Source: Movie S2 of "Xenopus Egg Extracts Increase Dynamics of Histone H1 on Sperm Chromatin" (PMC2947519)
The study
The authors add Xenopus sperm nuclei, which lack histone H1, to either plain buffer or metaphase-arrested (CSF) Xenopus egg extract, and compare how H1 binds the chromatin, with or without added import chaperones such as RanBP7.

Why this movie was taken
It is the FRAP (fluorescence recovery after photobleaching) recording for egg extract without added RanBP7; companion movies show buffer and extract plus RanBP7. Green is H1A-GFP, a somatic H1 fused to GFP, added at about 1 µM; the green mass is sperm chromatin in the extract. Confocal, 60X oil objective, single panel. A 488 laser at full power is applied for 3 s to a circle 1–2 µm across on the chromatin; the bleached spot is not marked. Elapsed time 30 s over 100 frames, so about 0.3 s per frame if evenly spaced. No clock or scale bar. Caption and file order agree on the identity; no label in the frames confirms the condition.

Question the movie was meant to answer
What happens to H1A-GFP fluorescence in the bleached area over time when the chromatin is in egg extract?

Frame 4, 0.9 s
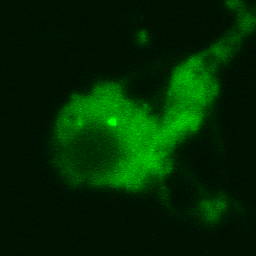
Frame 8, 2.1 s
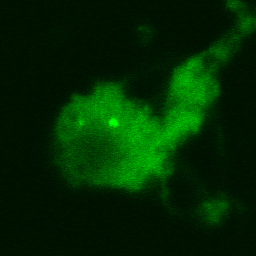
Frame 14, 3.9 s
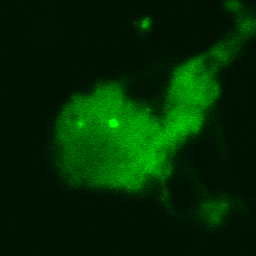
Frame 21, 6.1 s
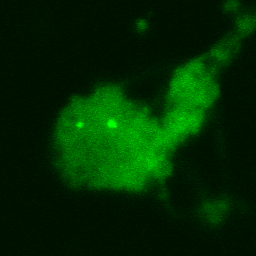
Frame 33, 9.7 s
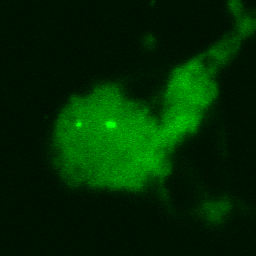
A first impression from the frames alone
H1A evens out inside the lobe within seconds, but the lobe–extension difference persists to the end. Seen: the bleached dip nearly vanishes within the lobe by about 10–17 s. The lobe stays dimmer than the neck and extension to 30 s, although before the bleach the lobe was at least as bright as the extension. Earlier measurements put the patch within about 5% of the lobe but at only about 83% of its pre-bleach level relative to the extension. Known: a protein that repeatedly binds and unbinds spreads slowly over long distances even when local exchange is fast. Inference: H1A is retained locally, perhaps by rebinding and by the narrow neck, so a chromatin mass acts as a partly separate H1 pool. A fast-mixing pool in the extract feeding all chromatin equally should have erased this difference, so such a pool probably supplies only a minor share on this time scale. The 70% endpoint would then mostly reflect depletion of the lobe rather than immobile H1A.

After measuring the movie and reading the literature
H1 evens out locally; far chromatin lags behind
In one bleached sperm nucleus in frog egg extract, H1 evened out within its own lobe in about ten seconds but was still about 15% short relative to distant chromatin at 30 seconds, as expected if H1 spreads slowly along chromatin while some is refilled from outside the imaged plane.

Does H1 return to a bleached spot sideways along chromatin, or from the surrounding extract? The first reader saw the spot fade while its lobe stayed dimmer than the extension, and inferred a locally held pool with little outside help.

Limits first. This is one nucleus. No movie bleaches a whole lobe or records depth, so the source of returning H1A and the role of rebinding are untested. The neck could be tested only weakly, and the result is undecided.

The observation holds in 1 of 1 nucleus. The patch levels with its surrounding ring with a time constant of 5.1 s and ends at 0.95 of it, yet the lobe ends at 0.85 of its starting brightness relative to the extension. The gap is shrinking, partly because the extension dims, and it nearly vanishes against a small drifting blob, a poor reference. The RanBP7 movie repeats it imperfectly: the patch ends at 0.90 of far chromatin, but another ratio overshoots, showing drift of about 10%. In buffer nothing refills.

Two parts of the interpretation survive for this nucleus. Little H1A looks immobile locally, so the raw 70% endpoint is mostly lobe depletion. And spread is slow: fitted diffusion covers about 70 pixels during the movie, while the extension lies about 110 away. Binding-slowed spread of H1 is known from live nuclei (PMC4053610).

The claim that outside supply is minor is not established. In 2 of 2 extract movies total in-plane signal rises after the bleach; in buffer it only falls. In this movie the lobe gains about 47,000 units before any focus shift, while the extension loses about 7,000. The larger gain later, about 108,000, is inflated by refocusing. A model with an outside source fits better than closed diffusion, with or without immobile H1A, and simulations gave no false preference in 3 of 3 closed cases. A source acting over tens of seconds can matter and still leave a gap. But it may be chromatin above and below the plane rather than extract.

The neck remains open: barriers fit as well or marginally better, and a simulated barrier was barely detectable.

The paper's averaged curve ends near 93%, and its insets crop out the extension. Dividing the patch by whole-chromatin signal lifts its endpoint from 0.69 to 0.90, so normalisation probably hides the depletion (inference). No figure shows a spatial comparison. What is new is only a modest case of a known effect.

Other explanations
1. First reader's version (locally held pool, neck helps, extract minor), about 15%. Supported: slow long-range spread; endpoint mostly lobe depletion, since patch/ring reaches 0.95 in S2 (n=1). Neck: UNDECIDED. A neck 2-50 times less permeable fits as well or marginally better (4.19-4.21 versus 4.35; 9.55 versus 9.83), and the steepest brightness change lies near it; a simulated tenfold neck barrier changed chi2/n only from 9.73 to 7.55, so power is low. Extract minor: not excluded, because 'outside the plane' may be chromatin; but the argument that a pool would have erased the gap fails, since a slow supply leaves a gap. 
2. Out-of-plane chromatin is the main source, no extract needed: about 30%, overlapping with the best explanation's diffusion part. Against, weakly: S3's mass gains on an unconnected mass, but that mass itself dimmed 12%. 
3. Focus drift creates most of the gap or of the gain: about 10%. The gap starts exactly at the bleach and total rises before the frame-15 shift, but drift clearly adds several percent. 
4. Reversible GFP photobleaching: buffer patch 0.084 to at most 0.092, different medium; under 5%. 
5. Immobile H1A: closed diffusion with about 10% immobile fits worse (9.42); a few percent cannot be excluded.

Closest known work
Nearest: PMC4053610 (opened passages): strip FRAP of H1 with spatial profiles in live nuclei; effective diffusion ~0.015 um2/s slowed by binding, half-time growing with bleach size, ~25% bound. Same: binding-slowed spread makes larger distances lag. Differs: intact nuclei, not open chromatin in egg extract. What is left as new is only the setting: an n=1 lobe-extension lag plus an out-of-plane gain. 
PMC2947519 (source, opened): same movie, fast recovery, no spatial analysis found. 
PMC9758202 (opened passages): half-FRAP separates internal mixing from outside exchange; free-diffusion dip 10±3%. Here the 45-60 px bin dips from 0.95 to about 0.87 relative to extension: no large dip, but not a half-bleach and not calibrated. 
PMC6095493 (opened passages): H1 moves between nuclei in a fungus over hours. 
PMC6451077 (opened passages): FRAP modelling method. 
PMC3415426 (abstract only): imaging bleaching must be modelled.

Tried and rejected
Blob as reference: it moves and dims, and unlike the extension it shows almost no remaining gap. Pixel ratio maps: motion edges. Neck permeability: not identifiable, low power. Pure outside source without spreading: chi2/n 23.1. Closed plus immobile: 9.42. Patch/ring in S3: overshoots to 1.095, unreliable. Unbleached S3 chromatin beyond 45 px falls 0.91 to 0.81, so in-plane transfer also contributes there. Imaging loss in buffer versus extract as proof of replenishment: suggestive only, settings and medium may differ. No model is statistically clean (chi2/n above 1), though 4.35 is no worse than fits to simulations with 2.5% regional wobble. Literature searches for half-bleach and mitotic H1 exchange gave nothing closer.

